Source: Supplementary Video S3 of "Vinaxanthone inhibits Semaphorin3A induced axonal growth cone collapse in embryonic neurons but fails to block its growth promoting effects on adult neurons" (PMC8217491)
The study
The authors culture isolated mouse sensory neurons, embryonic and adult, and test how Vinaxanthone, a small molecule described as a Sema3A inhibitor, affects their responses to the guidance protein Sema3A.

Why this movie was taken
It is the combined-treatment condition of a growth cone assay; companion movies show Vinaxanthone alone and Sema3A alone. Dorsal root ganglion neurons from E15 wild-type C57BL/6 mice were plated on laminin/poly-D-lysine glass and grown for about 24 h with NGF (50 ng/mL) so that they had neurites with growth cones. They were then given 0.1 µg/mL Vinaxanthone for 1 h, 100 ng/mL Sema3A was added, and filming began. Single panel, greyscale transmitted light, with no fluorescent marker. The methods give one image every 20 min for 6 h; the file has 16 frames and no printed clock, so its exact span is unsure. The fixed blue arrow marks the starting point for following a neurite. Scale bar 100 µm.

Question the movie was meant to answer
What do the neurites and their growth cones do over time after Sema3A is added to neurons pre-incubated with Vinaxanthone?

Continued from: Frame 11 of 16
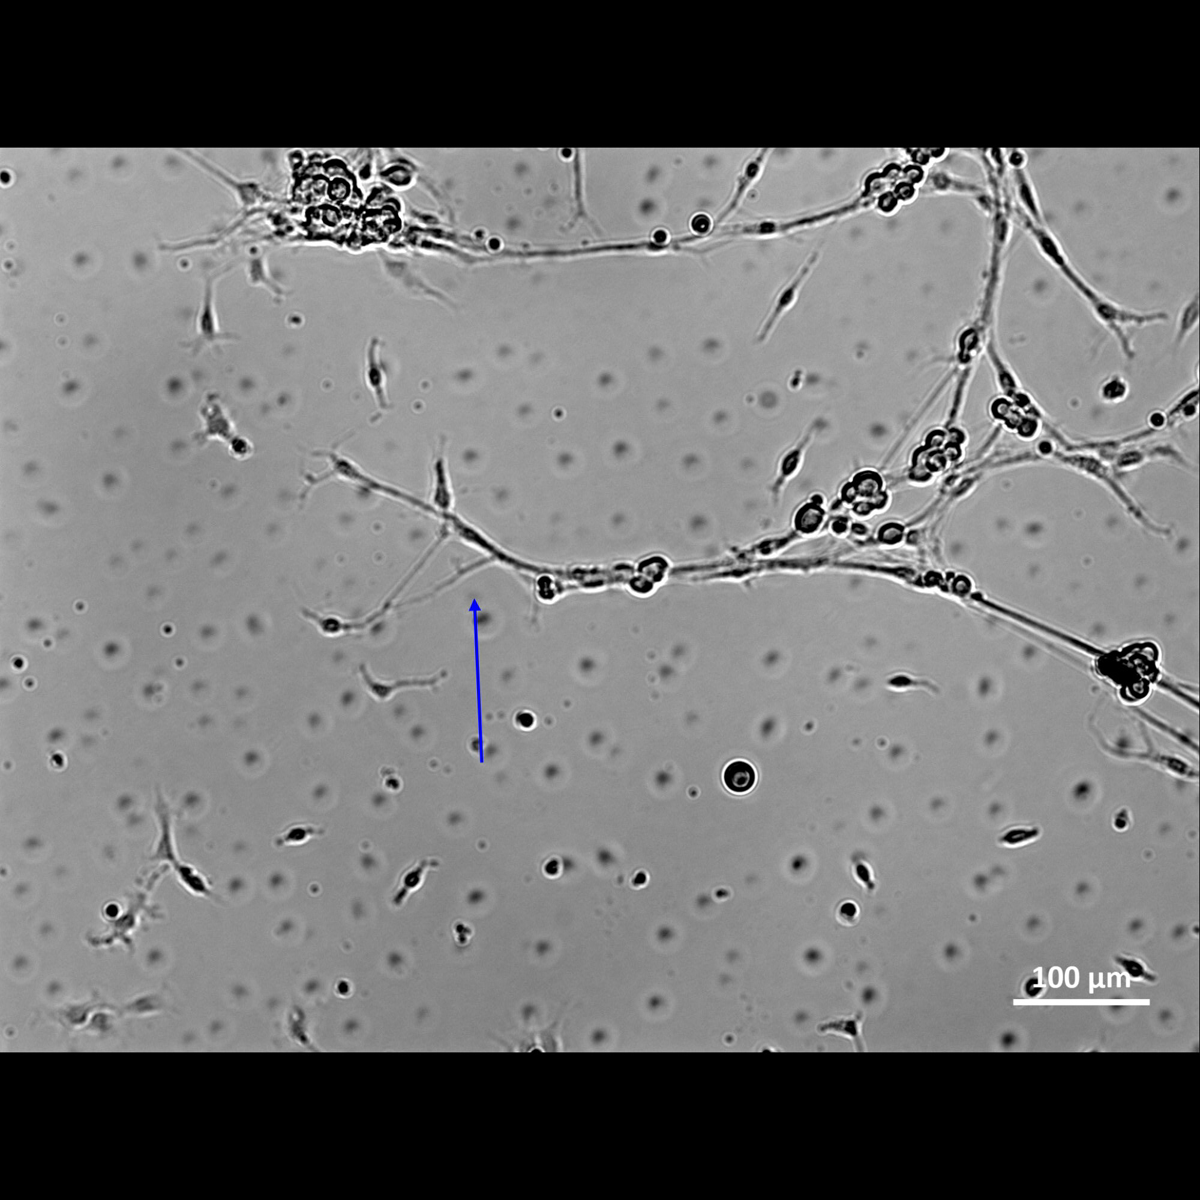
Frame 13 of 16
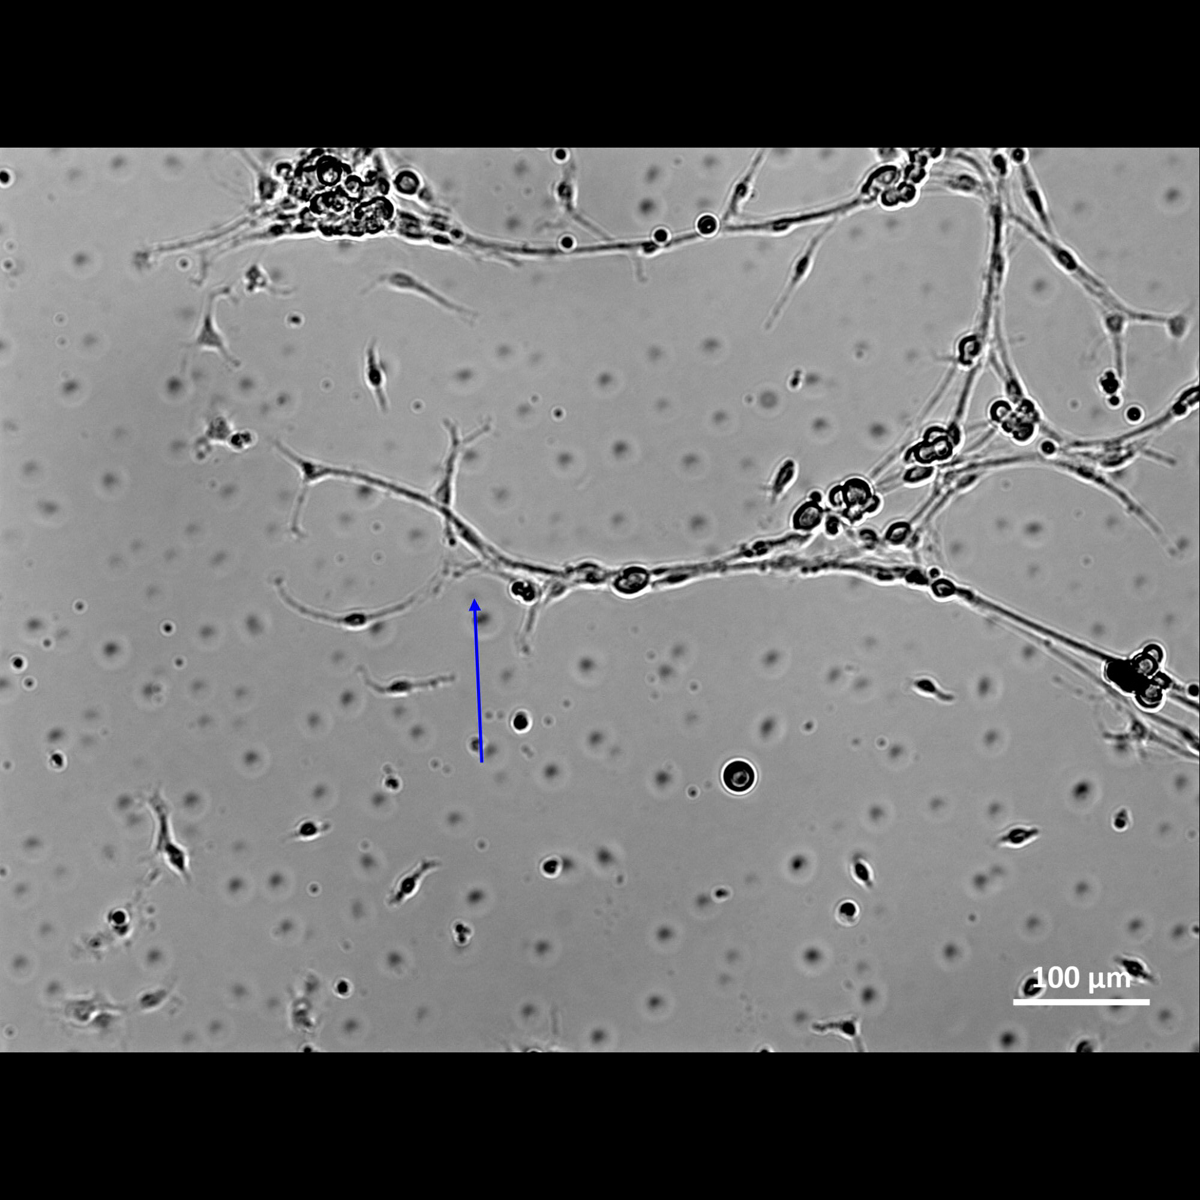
The advancing front is now splitting into a part that grows and a part that lets go, about 4 h after Sema3A by the nominal timing. The upper arm consolidates into a smooth, thicker cable, and its leading spindle cell moves about 20-25 µm outward behind a splayed, forked tip. The lower arm instead loses its strand to the branch point, late in the interval. It now bows as a loose arc, barely meeting the shaft, as its spindle cell shifts back toward the shaft and sends a process about 40 µm the other way. Strands may have detached under tension, or axons retracted, perhaps in a local Sema3A response. With its spindle cell sending processes both ways, much of this arm now looks glial.

Outgrowth continues elsewhere. The side process on the upper cable vanishes completely, then a short new one emerges beside the same spindle cell in a different direction, so it is probably that cell's own. A thin side branch on the shaft thickens and lengthens by about 25 µm, with a spindle-shaped cell at its base. Beyond the top junction, one arm touches a solitary spindle cell, which rounds up against its end, while the other reaches a clump of dark, rounded material. These contacts, like those at the leading front, join outgrowths to whatever they meet.

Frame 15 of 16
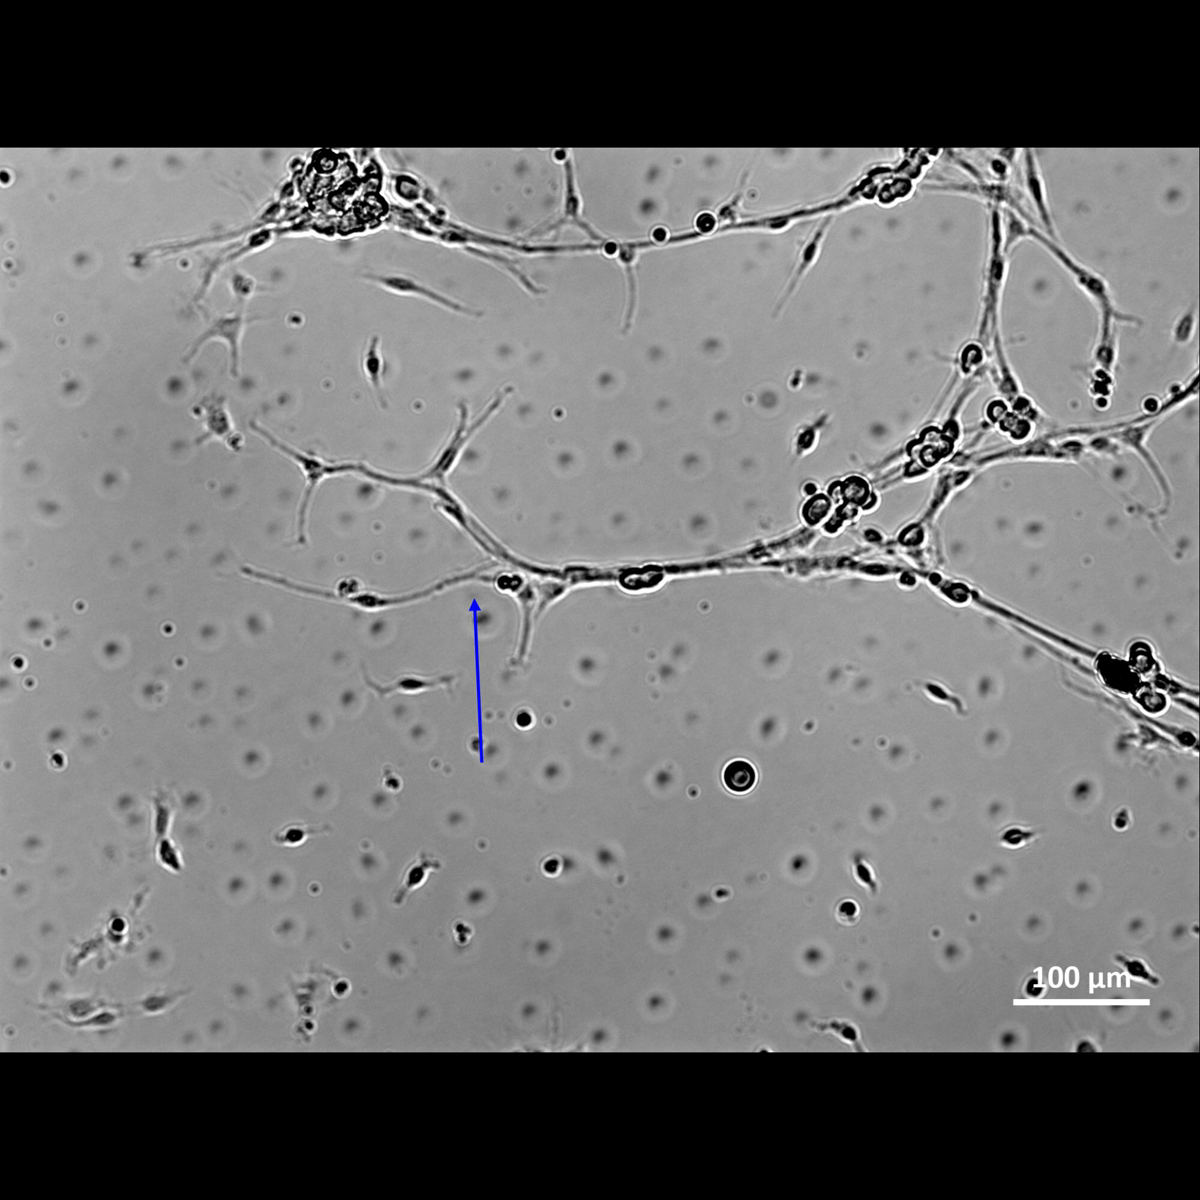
The network is mostly extending again about 4 h 40 min after Sema3A by the nominal timing, so last interval's loss was local and reversible. The lower arm first regains a continuous strand to the shaft, then straightens, probably under tension, while its far process gains about 25-30 µm. The upper arm's leading process and the side branch, whose spindle cell moves further out, each lengthen by 20-30 µm. On the upper cable, the new process grows by about 40 µm, and its spindle-shaped cell now bulges from the cable at its base. Many of these processes are therefore probably glial, so they do not directly show neuronal protection.

At the right-hand junction, two cables zip together, probably because axon-axon adhesion outweighs tension, as shown for cultured olfactory axons (PMC5478281). Late on, a long process there thins to a faint strand while a neighbouring one curves round to meet it, so retraction or displacement is possible.

Beyond the top junction, the solitary spindle cell separates again and the arm that had touched it shortens to a stub. A spindle cell instead moves down the other arm toward the dark clump, so cells can change which branch they follow.

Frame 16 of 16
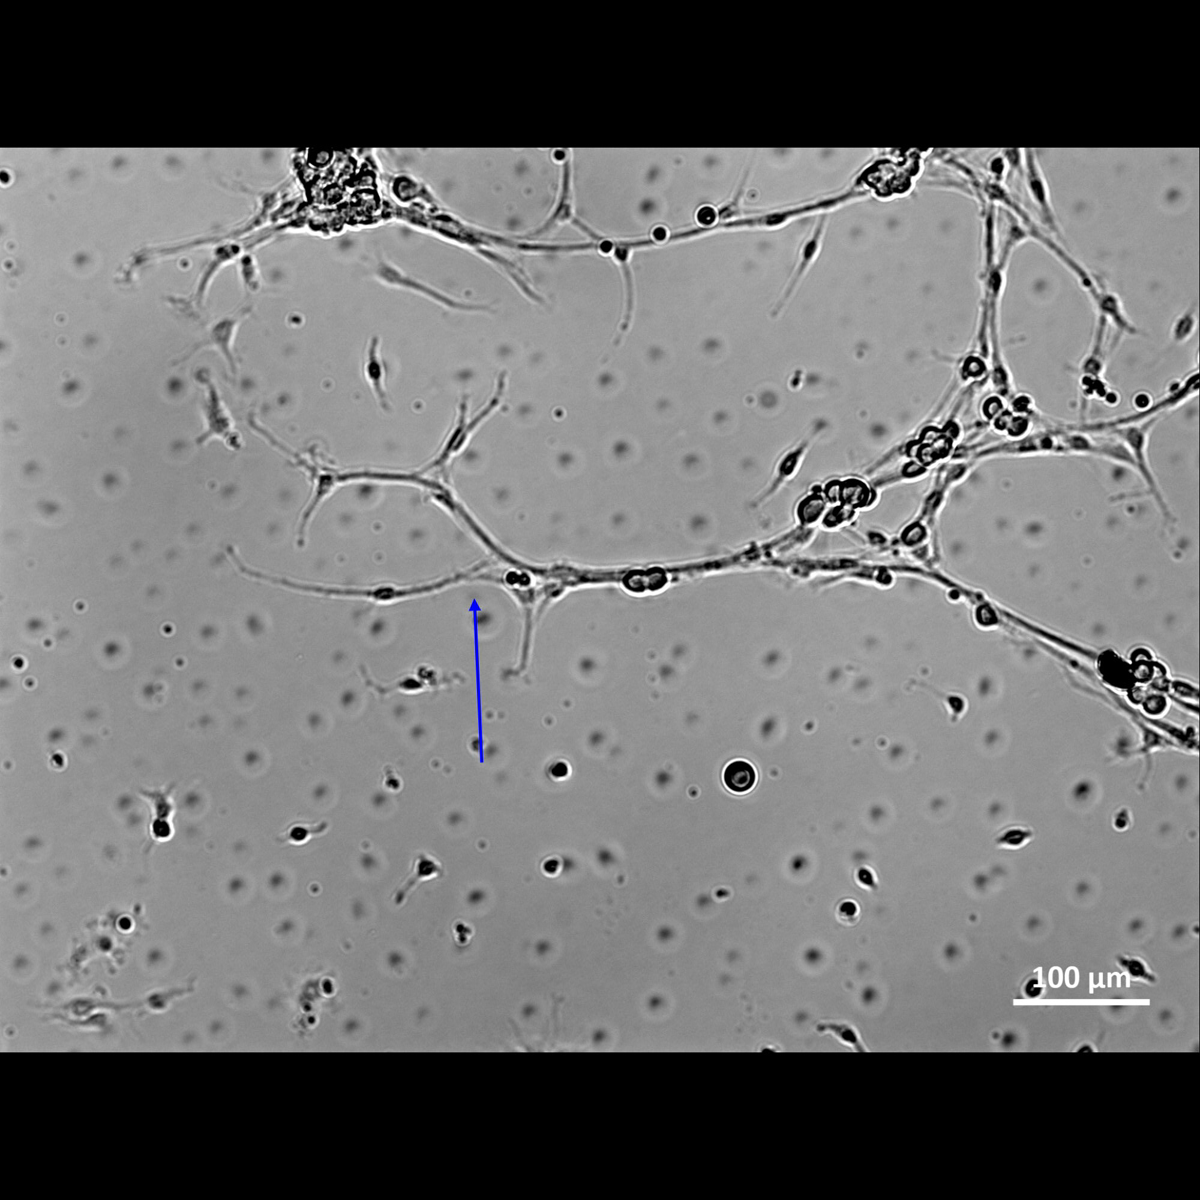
The network ends the film still extended, nominally 5 h after Sema3A, with no sign of general collapse. The lower arm's outer process gains roughly another 15-20 µm, and its strand to the shaft stays continuous while its spindle cell slides slightly toward the shaft. The upper arm roughly holds its length. The process hanging from the upper cable grows a fine tip.

At the right-hand junction, the curved process straightens and the faint strand beside it is gone. Below the top junction, beyond the arm whose spindle cell reached the dark clump, a fine process now appears to touch the cable beneath. A neuron slides about 25-30 µm along its cable, probably under tension or adhesion.

Sustained outgrowth fits Vinaxanthone blocking Sema3A. In the Sema3A-alone companion, fine tip processes are lost and the shafts become beaded, so Sema3A treatment there was followed by damage that this network does not show. However, glia contribute to many tips here and growth cones are poorly resolved, so the contrast is clearer for the network than for single axons.

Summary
Embryonic sensory neurons, supplied with NGF on laminin, extend neurites that bundle into cables joining clusters of cell bodies. Spindle-shaped cells, probably Schwann cell precursors or fibroblasts, move along and beyond these cables. In other work, Sema3A acts through neuropilin-1 and plexin-A; at this dose it collapsed about 60% of E15 mouse sensory growth cones in an hour, against about a third untreated (PMC4102519). Here, by the nominal timing, the followed bundle advances and forks during the first 80 min and stays spread at 2 h, by which time a spindle cell from within the bundle has moved up to the fork. From about 2 h 40 min to 3 h 20 min the front links with two solitary spindle cells, becoming a mixed chain of neurites and probable glia. The lower arm loses its strand to the branch point by 4 h, but has a continuous link to the shaft by 4 h 40 min. At 5 h both arms reach roughly 190-205 µm beyond the original tip, although joined cells supply part of that span. Meanwhile, neuronal clusters compact and merge, probably through adhesion and cable tension.

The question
After Sema3A is added to Vinaxanthone-treated neurons, the network keeps extending and branching, with no general collapse. Frames 1-5 are the best evidence for neurite advance: a spindle cell already lies in the bundle, but the tip extends well ahead of it. Frames 7-16 show continued extension of a mixed front. Some processes shorten or detach, notably between frames 1 and 5 and between frames 9 and 13, but most of these are linked to spindle cells. The companions help. With Sema3A alone, fine tip processes disappear and the shafts become rough, then beaded; with Vinaxanthone alone, a front branches and advances much as here. Together they fit Vinaxanthone blocking Sema3A. The answer is still partial: each condition is one field, the Sema3A-alone film differs in magnification and its beading could include degeneration beyond collapse, single growth cones are poorly resolved, and many tips here may be glial.

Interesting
Spindle cells near the front join it and line up with its strands (frames 8-16), while many distant ones barely move. Others leave the large clump (frames 5-13), and one long process from it proves to be such a cell. Contact with axons may recruit and orient them. I am confident of the joining and leaving, but not of the cause or cell identity. Sox10 or p75NTR staining with an axon marker would identify them; blocking N-cadherin or ErbB signalling would test recruitment.

Neuronal cell bodies slide along cables, and a once-separate neuron merges with a neighbouring cluster (frames 1-16). Movement is clear; tension and adhesion are my guess, supported by work showing that these two forces set axon zippering in culture (PMC5478281). Cutting a cable by laser and watching recoil, or inhibiting myosin II, would test this.

The lower arm detaches, then relinks to the shaft (frames 12-15), and an upper-cable process disappears before a new one grows beside the same spindle cell (frames 9-16). This could be glial exploration, tension failure or incomplete Sema3A block. The events are fairly certain, their cause unknown. Vehicle controls, labelled axons with actin imaging at one-minute intervals, and a Vinaxanthone dose series would separate these.

